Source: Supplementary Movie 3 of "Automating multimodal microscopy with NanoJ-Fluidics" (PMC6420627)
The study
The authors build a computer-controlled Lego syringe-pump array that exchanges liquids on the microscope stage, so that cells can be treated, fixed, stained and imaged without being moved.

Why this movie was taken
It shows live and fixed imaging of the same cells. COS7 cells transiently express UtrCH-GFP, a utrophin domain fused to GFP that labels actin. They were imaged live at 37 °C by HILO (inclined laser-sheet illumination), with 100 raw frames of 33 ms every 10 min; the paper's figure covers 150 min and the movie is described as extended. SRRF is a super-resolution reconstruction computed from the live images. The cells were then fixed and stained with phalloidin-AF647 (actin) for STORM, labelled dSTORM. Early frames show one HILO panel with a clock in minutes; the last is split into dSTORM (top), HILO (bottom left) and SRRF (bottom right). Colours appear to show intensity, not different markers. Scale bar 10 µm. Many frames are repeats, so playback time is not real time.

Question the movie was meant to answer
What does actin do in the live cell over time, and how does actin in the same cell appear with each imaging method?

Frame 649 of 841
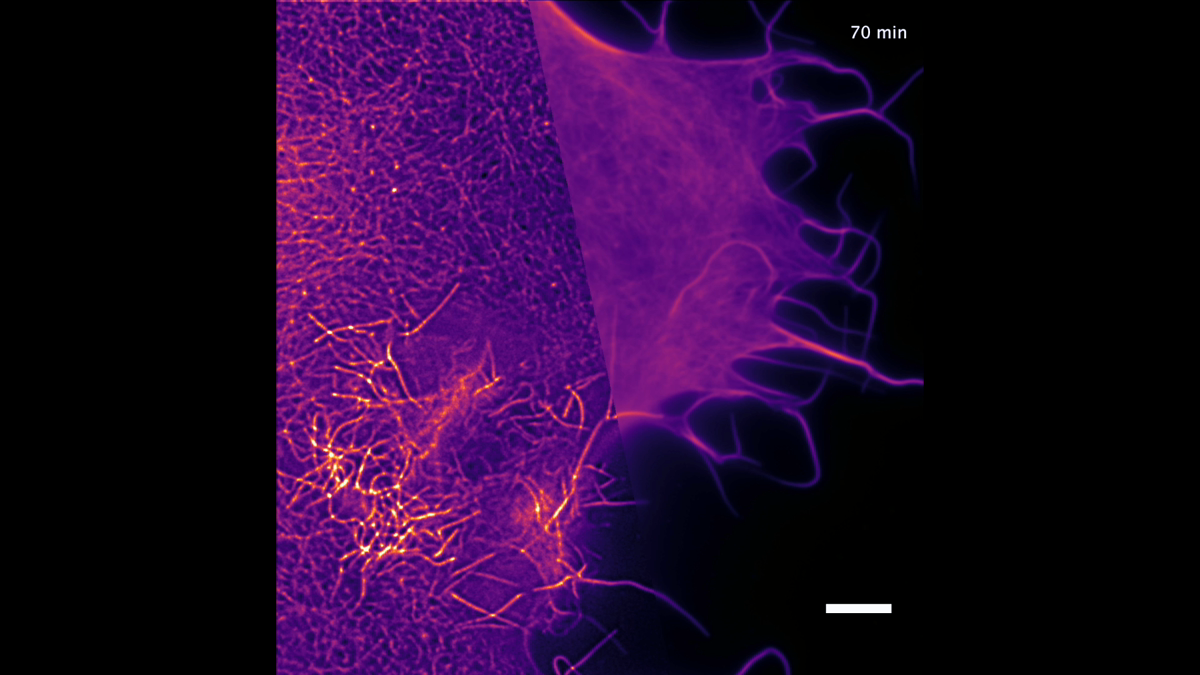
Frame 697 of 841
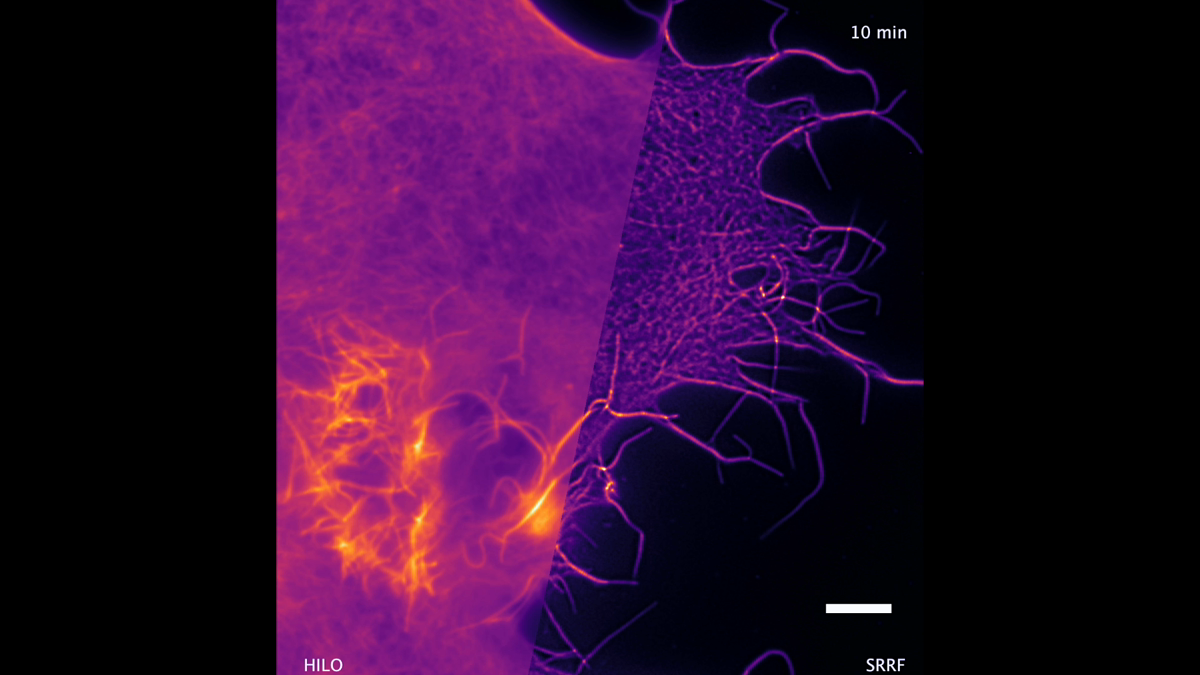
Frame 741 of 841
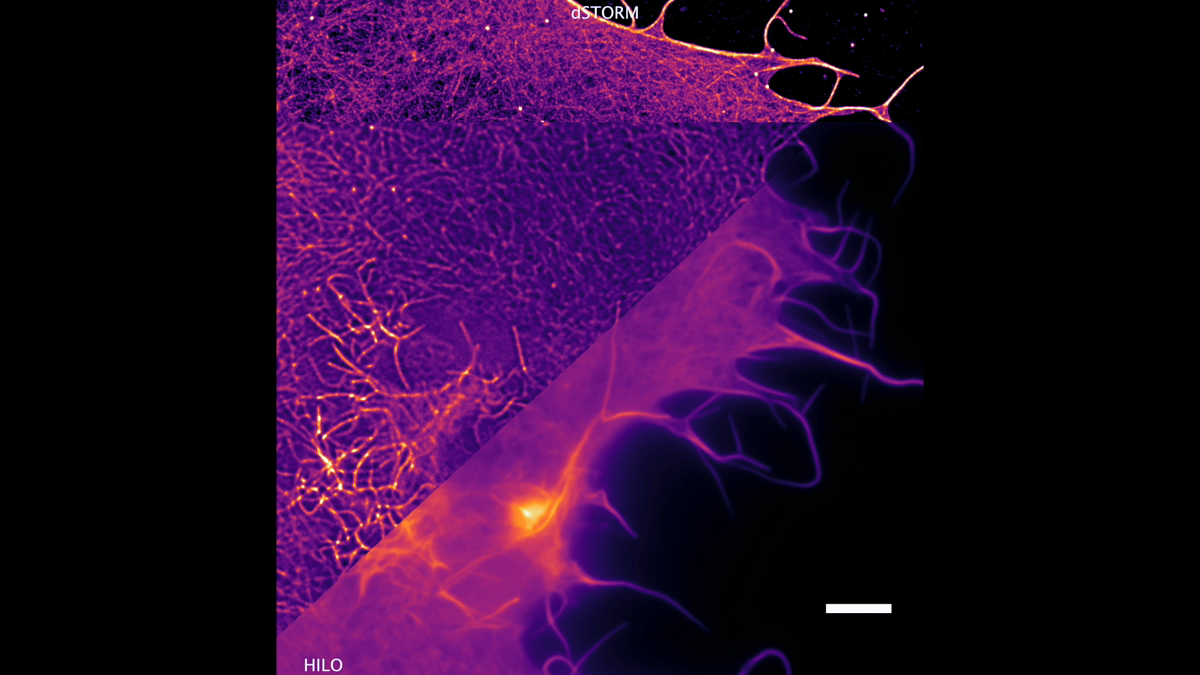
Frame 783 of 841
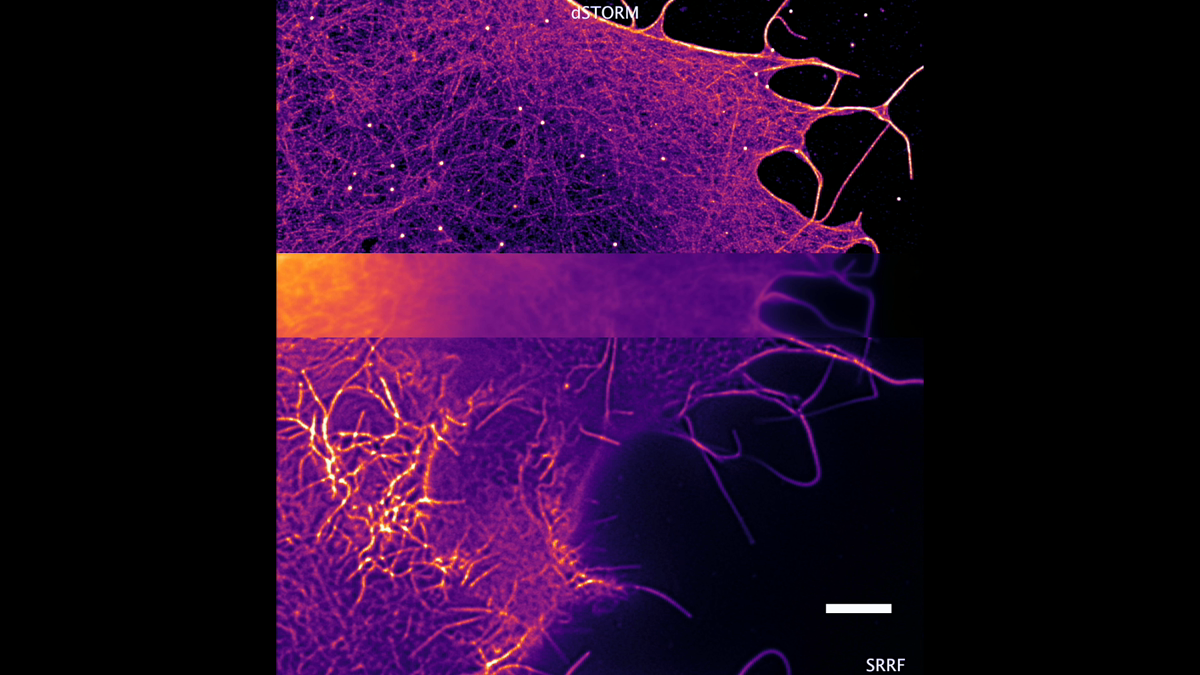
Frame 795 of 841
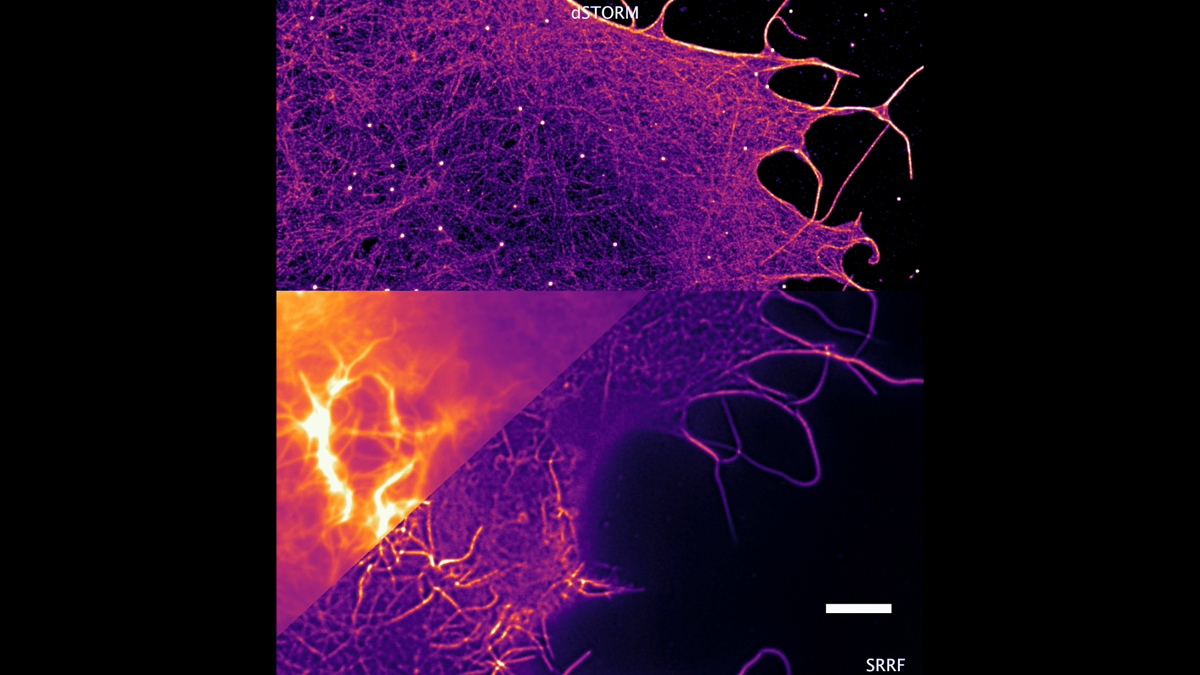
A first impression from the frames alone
A corridor without visible cortical mesh flanks the scaffold in life, close to where phalloidin later shows black F-actin-poor openings. Seen: SRRF at 60–110 min (frames 649, 741, 764, 625, 783) and at 150 min (frame 207) shows a smooth zone beside the tangle, without the crisscross strands found elsewhere in the sheet. The fixed dSTORM image (frames 309–417) has sharp black openings in nearly the same strip, roughly in line with the inward end of the bay. HILO still shows smooth UtrCH signal there. Inference: the ventral cortex may be locally depleted or lifted off the glass beside the scaffold for over an hour, and may be a weak line where the sheet later opens. The scaffold may take filaments from neighbouring cortex, or it may sit on a fold that raises the membrane. The notes treated the gap mainly as a mismatch in the fixed image, not as a lasting live zone that precedes the openings.

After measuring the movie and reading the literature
Two meshless actin patches, not one lasting corridor
In one living cell, two patches lost their visible actin mesh at different times; only one of them overlaps the later black area, and the movie cannot show whether the mesh was lost or moved out of focus.

The first reader saw a corridor without actin mesh beside the scaffold and tied it to black openings in the fixed dSTORM image. In this one cell the smoothness is real, the single lasting corridor is not, and the cause cannot be told.

There are two patches. At 150 min SRRF texture is below 60% of the sheet value over 106 and 110 µm²; elsewhere in the cell 0.6% passes that threshold. HILO agrees. The upper patch falls from 0.69 to 0.27 between 60 and 80 min without losing mean brightness, below all 49 sheet regions tested. The bay head falls later, from 1.55 at 100 min to 0.24 at 150, having carried a bright bundle and filaments before.

Only one of two patches overlaps the black. Over 12 threshold pairs, 0-5.5% of the upper patch and 45-77% of the bay-head patch are black in dSTORM. The upper patch contains ordinary phalloidin mesh. The small inner opening sits at its tip, where filaments stood at 40-90 min. A zone bare for over an hour that later opens is therefore not supported. In fairness to the first reader, 61% of the black in-cell area was smooth beforehand, nearly all at the bay head.

My preferred cause is membrane leaving the focal layer, at about even odds. Two other edges stay sharp, so global drift is unlikely, and a 3-4 px blur of the upper region's earlier image reproduces its later texture. The paper's fixed GFP images show haze, by eye, where dSTORM is black, so black there need not mean a tear. The authors' difference map has 'live only' signal at the bay edge and 'fixed only' over the upper patch.

One test went against this reading. The bay-head edge gradient falls from 5.5 to 0.85, but simply capping the bright edge bundle, without blur, gives 1.1-1.3. The fall can thus be bundle loss, and pure blur would need 6-8 px or more. Mean brightness also drops there. True loss of cortex remains a strong rival, and a vacuole is possible at the upper patch. A z-stack, membrane marker or interference image would decide; none exists.

The paper displays the changes without discussing them; Note 5 calls morphology largely constant. None of its three other movies can test a repeat. Searches found fixation effects, axial ambiguity and endothelial tunnels, but no equal case. What is left is modest: separate onsets, and a caution against reading black in single-plane dSTORM as absent cell.

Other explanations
True local loss of cortex and edge bundle: about 35% at the bay head, 20% at the upper patch. For: bundle loss alone gives the edge softening; texture falls in absolute terms. Against: haze remains; the upper patch shows mesh after fixation, though that could also be regrowth or fixation-induced settling. Transfer of filaments to the scaffold is untested; scaffold brightening is part of a left-side brightening.

Vacuole or organelle excluding the sheet at the upper patch: about 20% there. For: dim shadow with a fairly definite border at 150 min. Against: later mesh. Untested.

SRRF, haze or display artefact alone: about 10%. Against: HILO texture falls and 49 of 49 sheet ROIs stay higher.

Weak line that later opens: about 5%. Against: 1 of 2 patches does not go black; inner opening held filaments at 40-90 min; haze spans the bay-head black area by eye. For: 61% of the black in-cell area was smooth beforehand, almost all at the bay head.

Fixation as the whole cause: rejected for the live patches; may set the black extent.

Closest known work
Nearest opened: PMC6420627 (source), same cell; its Supplementary Fig. 6 already maps live-fixed change in both areas. Left as new: only the separate onset times and the 1-of-2 overlap with dSTORM black.

PMC7655149 (opened in passages): live SRRF of COS-7 UtrCH-GFP, same method; no such zone in the passages read.

PMC4958280 (opened in passages): fixation effects on COS-7 actin in SMLM; not the same cell live.

PMC9678867 (opened in passages): TIRF actin intensity depends on axial position; same caution, other cell and method.

Not opened, abstracts only: PMC5490010, PMC10959525 (endothelial transcellular tunnels); PMC6460894 (fixation disrupts actin).

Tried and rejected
20-80% edge width: dominated by outside glow, no trend. Maximum edge gradient as evidence of lifting: rejected after the rim-capping control, because bundle loss alone gives almost the same fall. Blur of 3-4 px as an explanation of the bay head: rejected, 6-8 px or more is needed. A lower-bay-wall edge control was noisy (3.5, 4.1, 2.9, 2.2, 1.6, 2.4, 1.5) and softens too. Inferno and magma inversion fit poorly, so L* was used. Full-field SRRF before 150 min is limited by wipes. Frames within a time point are near-copies and were not counted as repeats.

